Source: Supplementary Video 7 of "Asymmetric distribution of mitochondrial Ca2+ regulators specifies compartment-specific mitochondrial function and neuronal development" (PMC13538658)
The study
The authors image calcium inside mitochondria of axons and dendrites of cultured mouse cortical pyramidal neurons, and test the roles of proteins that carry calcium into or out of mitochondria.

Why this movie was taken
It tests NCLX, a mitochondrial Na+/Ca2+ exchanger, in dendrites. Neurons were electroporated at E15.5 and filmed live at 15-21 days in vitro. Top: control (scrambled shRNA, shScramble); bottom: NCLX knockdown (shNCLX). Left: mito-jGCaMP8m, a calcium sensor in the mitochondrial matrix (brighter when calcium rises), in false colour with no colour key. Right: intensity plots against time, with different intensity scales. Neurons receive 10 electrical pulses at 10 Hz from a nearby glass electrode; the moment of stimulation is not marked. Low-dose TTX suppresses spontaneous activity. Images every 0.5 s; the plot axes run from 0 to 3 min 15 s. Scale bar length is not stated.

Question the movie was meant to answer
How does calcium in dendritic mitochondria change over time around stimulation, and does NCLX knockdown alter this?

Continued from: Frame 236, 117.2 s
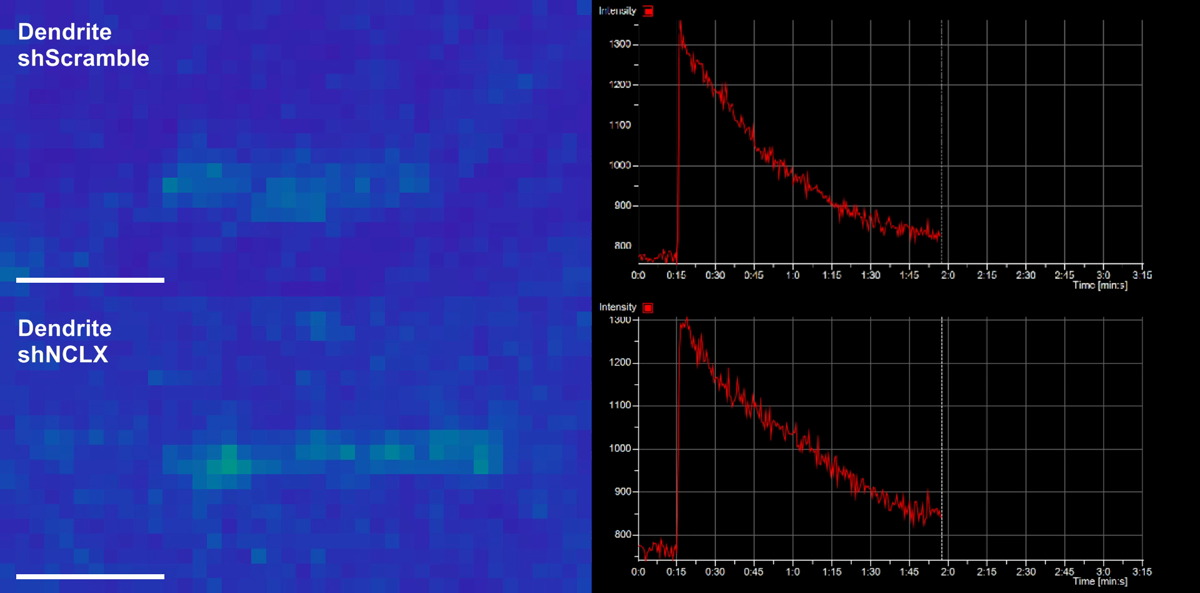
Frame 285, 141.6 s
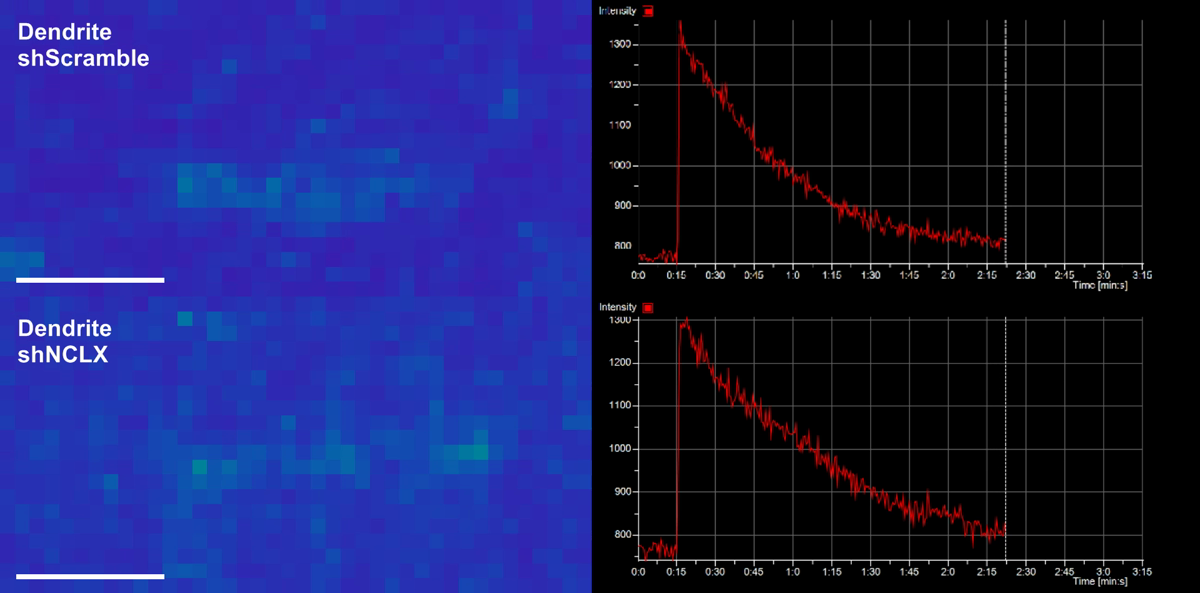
Mitochondria in both dendrites have cleared nearly all of their calcium, and the knockdown's small excess over the control has gone. Control matrix calcium creeps from about 830 to 815. The knockdown holds near 850 until about 126 s, then slips within a few seconds to a noisy band around 800–830, with brief dips close to baseline. Each now keeps roughly 7% of its peak rise, and the knockdown row breaks into faint patches while the control's dims more gently.

The knockdown's late step is too small against the noise to read confidently as faster export. A focus shift could also dim the row, though it does not visibly blur. Even so, the excess I tentatively linked to weaker NCLX last time did not last. About two minutes after the train, calcium has not stayed trapped in this dendrite, so residual NCLX or another exit such as TMEM65 or TMBIM5 is probably enough for recovery. Any effect of the knockdown here is limited to a temporary lag in mid-decay, which cell-to-cell variation could also explain.

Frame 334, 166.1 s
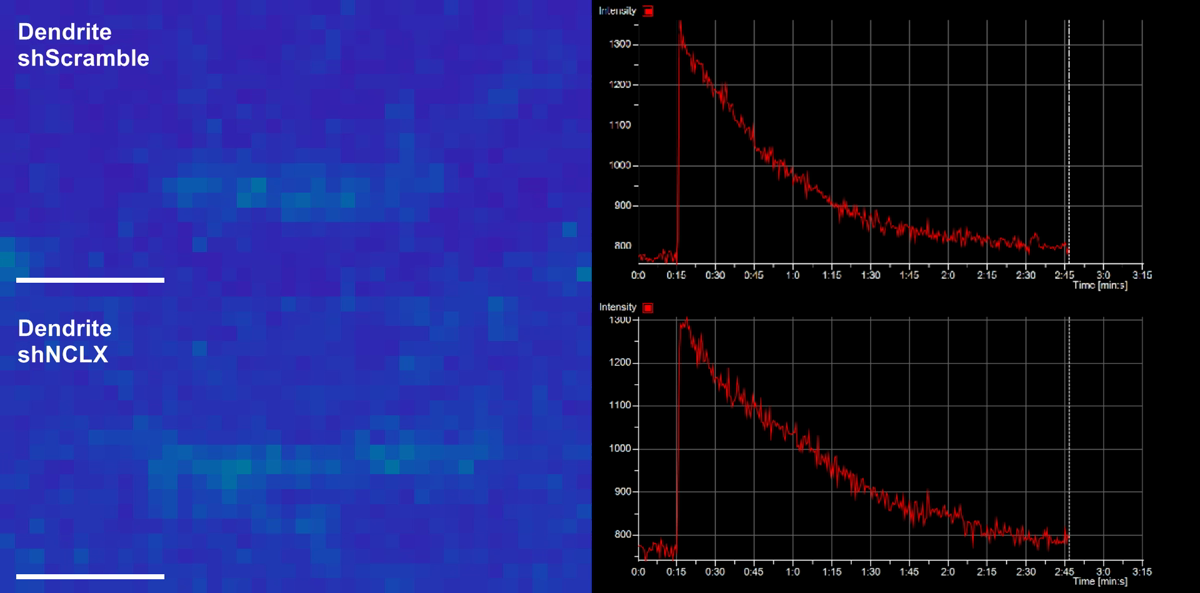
Mitochondria in both dendrites are almost back to resting calcium, and the knockdown finishes no later than the control. Control matrix calcium eases from about 815 to 795 and the knockdown's from about 810 to 790, leaving each with roughly 4% of its peak rise, close to the noise of baseline. The knockdown's late step down has not reversed in 40 s, so brief noise no longer explains it. It may simply have been the last of its calcium clearing, since the row shows no blurring.

Control calcium appears to rise to about 830 for some three seconds around 153 s, with a slight brightening spread over parts of the row, and then settles. A small spontaneous uptake is possible under low-dose TTX, but clearance after the train took far longer, so slight movement, focus change or noise is at least as likely.

Both rows stay faintly visible, as expected from resting sensor fluorescence. Full recovery by about 150 s after the train suggests that residual NCLX or another exit suffices in this dendrite.

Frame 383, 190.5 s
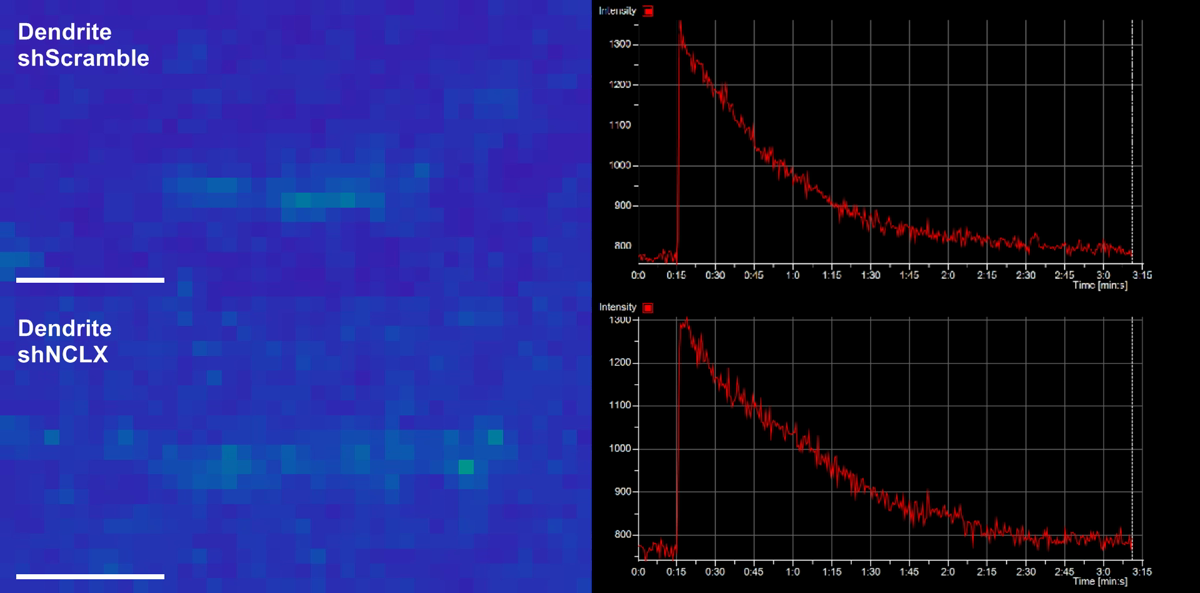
The mitochondria of both dendrites now rest at a steady low matrix calcium, so clearance is essentially over. Over these 24 s the control hovers near 785–805 and the knockdown near 780–800, each within noise of its own baseline, and the few bright spots that flicker in either row are not followed by a sustained rise.

Across the whole movie, half of the peak rise is lost about 30 s after the train in the control but about 45 s after it in the knockdown. The lag opened between about 32 and 52 s and had closed by about 140 s. Weaker NCLX efflux could cause it, yet the knockdown neither starts with a higher baseline nor ends with calcium trapped, so NCLX at normal levels is not needed for eventual recovery here. In hippocampal neurons after a burst, NCLX knockdown made no detectable difference 45 or 90 s after the peak and slowed recovery only at 300 s (PMC8808183). Residual NCLX or another exit such as TMEM65 or TMBIM5 probably finishes the job. One dendrite per condition, with unknown knockdown depth, cannot separate a true slowing from cell-to-cell variation.

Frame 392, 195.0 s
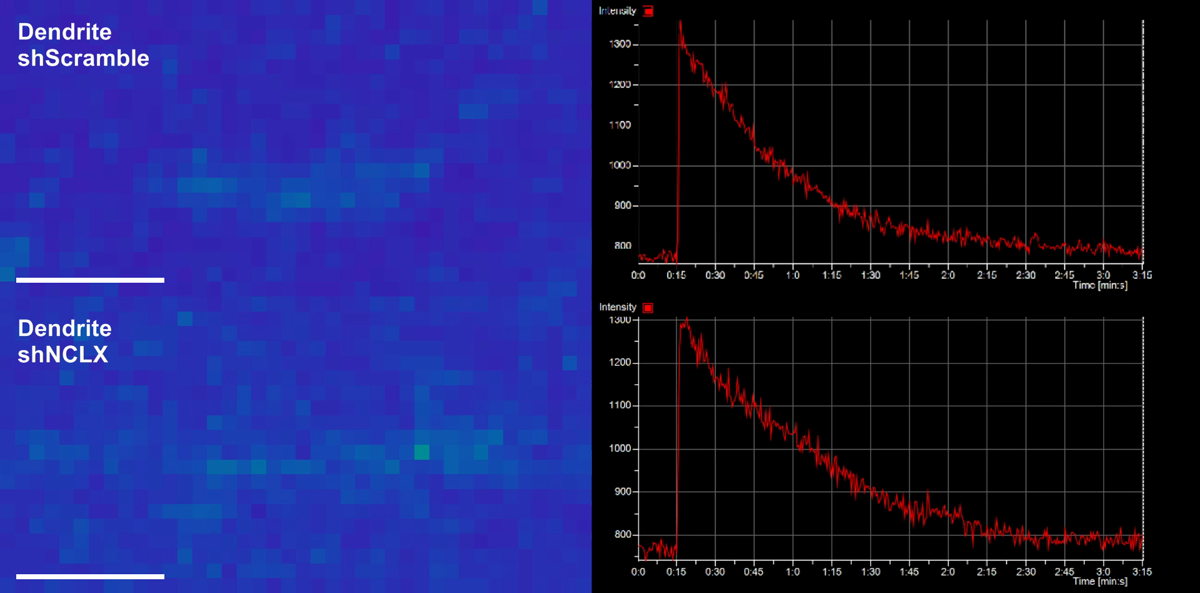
The mitochondria of both dendrites stay at a low matrix calcium level to the end of the recording, with no renewed uptake. The control trace ends near 780 and the knockdown near 780–790, each at most a few percent of its peak rise above where it started. The spots that brighten in either row do not persist, so they are probably noise in a dim signal rather than single mitochondria taking up calcium.

The knockdown's slower half-recovery does not come from the top of the response, where both dendrites held and began to fall at nearly the same time. Counted from about 23 s, when both traces stood near 1230–1250, the control loses half of its remaining rise in roughly 30 s and the knockdown in about 45 s. The lag therefore builds during mid-decay, where weaker NCLX export could act, although buffering or differences between these two cells could do the same. Recovery in the knockdown is still nearly complete, so either residual NCLX or another exit is enough here.

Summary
In dendrites, activity raises calcium around mitochondria, which is known to enter through MCU and to leave more slowly through exchangers such as NCLX. In companion recordings of this study, the SERCA inhibitor CPA abolishes the dendritic response, so calcium from the ER is probably needed for uptake. Here, matrix calcium stays low and steady in both dendrites for about 15 s. The ten-pulse train then loads mitochondria along each visible row within about a second (15.5–16.5 s), taking mito-jGCaMP8m from about 770 to 1355 in the control, briefly, and to 1300 in the knockdown. Both stay near 1300 for two to three seconds, then clear at similar rates until about 32 s, when roughly 70% of each rise remains. The knockdown then slows. Half of the rise is gone about 30 s after the train in the control and about 45 s after it in the knockdown. The gap closes by about 140 s, and both dendrites end at 195 s within a few percent of baseline. Matrix calcium thus far outlasts the one-second stimulus, which could prolong dehydrogenase activation, although metabolism was not measured.

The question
The first part is answered clearly for these two dendrites: mitochondrial calcium rises abruptly (15.5–16.5 s), decays slowly (22.9–141.6 s) and nearly returns to rest (195.0 s). The NCLX part is answered only partly. Knockdown does not visibly raise baseline, enlarge the peak, delay the start of clearance or trap calcium. Knockdown mitochondria do keep more of their load during mid-decay (39.4–92.8 s, at most about 13 points of the rise), as weaker efflux would predict, but recover as fully. The authors list this movie as showing no effect of NCLX knockdown on dendritic release. The early time course and full recovery agree with that; the mid-decay lag in this pair does not by itself, but one uncalibrated dendrite per condition cannot carry it. Dendrites without knockdown in companion recordings keep anywhere from about 63 to 89% of their rise at 29 s, so cells differ a good deal. Residual NCLX cannot be excluded.

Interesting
First, the knockdown lags in mid-decay yet finishes with the control. Chance differences between cells may be enough. In the authors' axon movie, listed as showing a delay, knockdown lengthens the half-decay by about 1.3–1.4-fold, no more than the 1.5-fold seen in this dendrite pair, so single examples cannot settle the contrast. Fitting many dendrites and axons, with rescue by shRNA-resistant NCLX, would test this.

Second, calcium is cleared despite the knockdown. Besides residual NCLX, the exit could be TMEM65, whose loss reduces sodium-dependent release from mouse brain mitochondria (PMC13254257), or the calcium/proton exchanger TMBIM5 (PMC9724676). Neither is tested here. Single and double knockdowns, with matrix sodium and pH imaged, could tell them apart.

Third, control calcium falls almost linearly from about 23 to 50 s, then bends. Phosphate buffering, an exporter near its maximum rate or sensor nonlinearity could shape this. I am fairly sure of the shape in this cell, but not of the mechanism. Calibrating the sensor, using a lower-affinity one, and altering matrix phosphate would help.

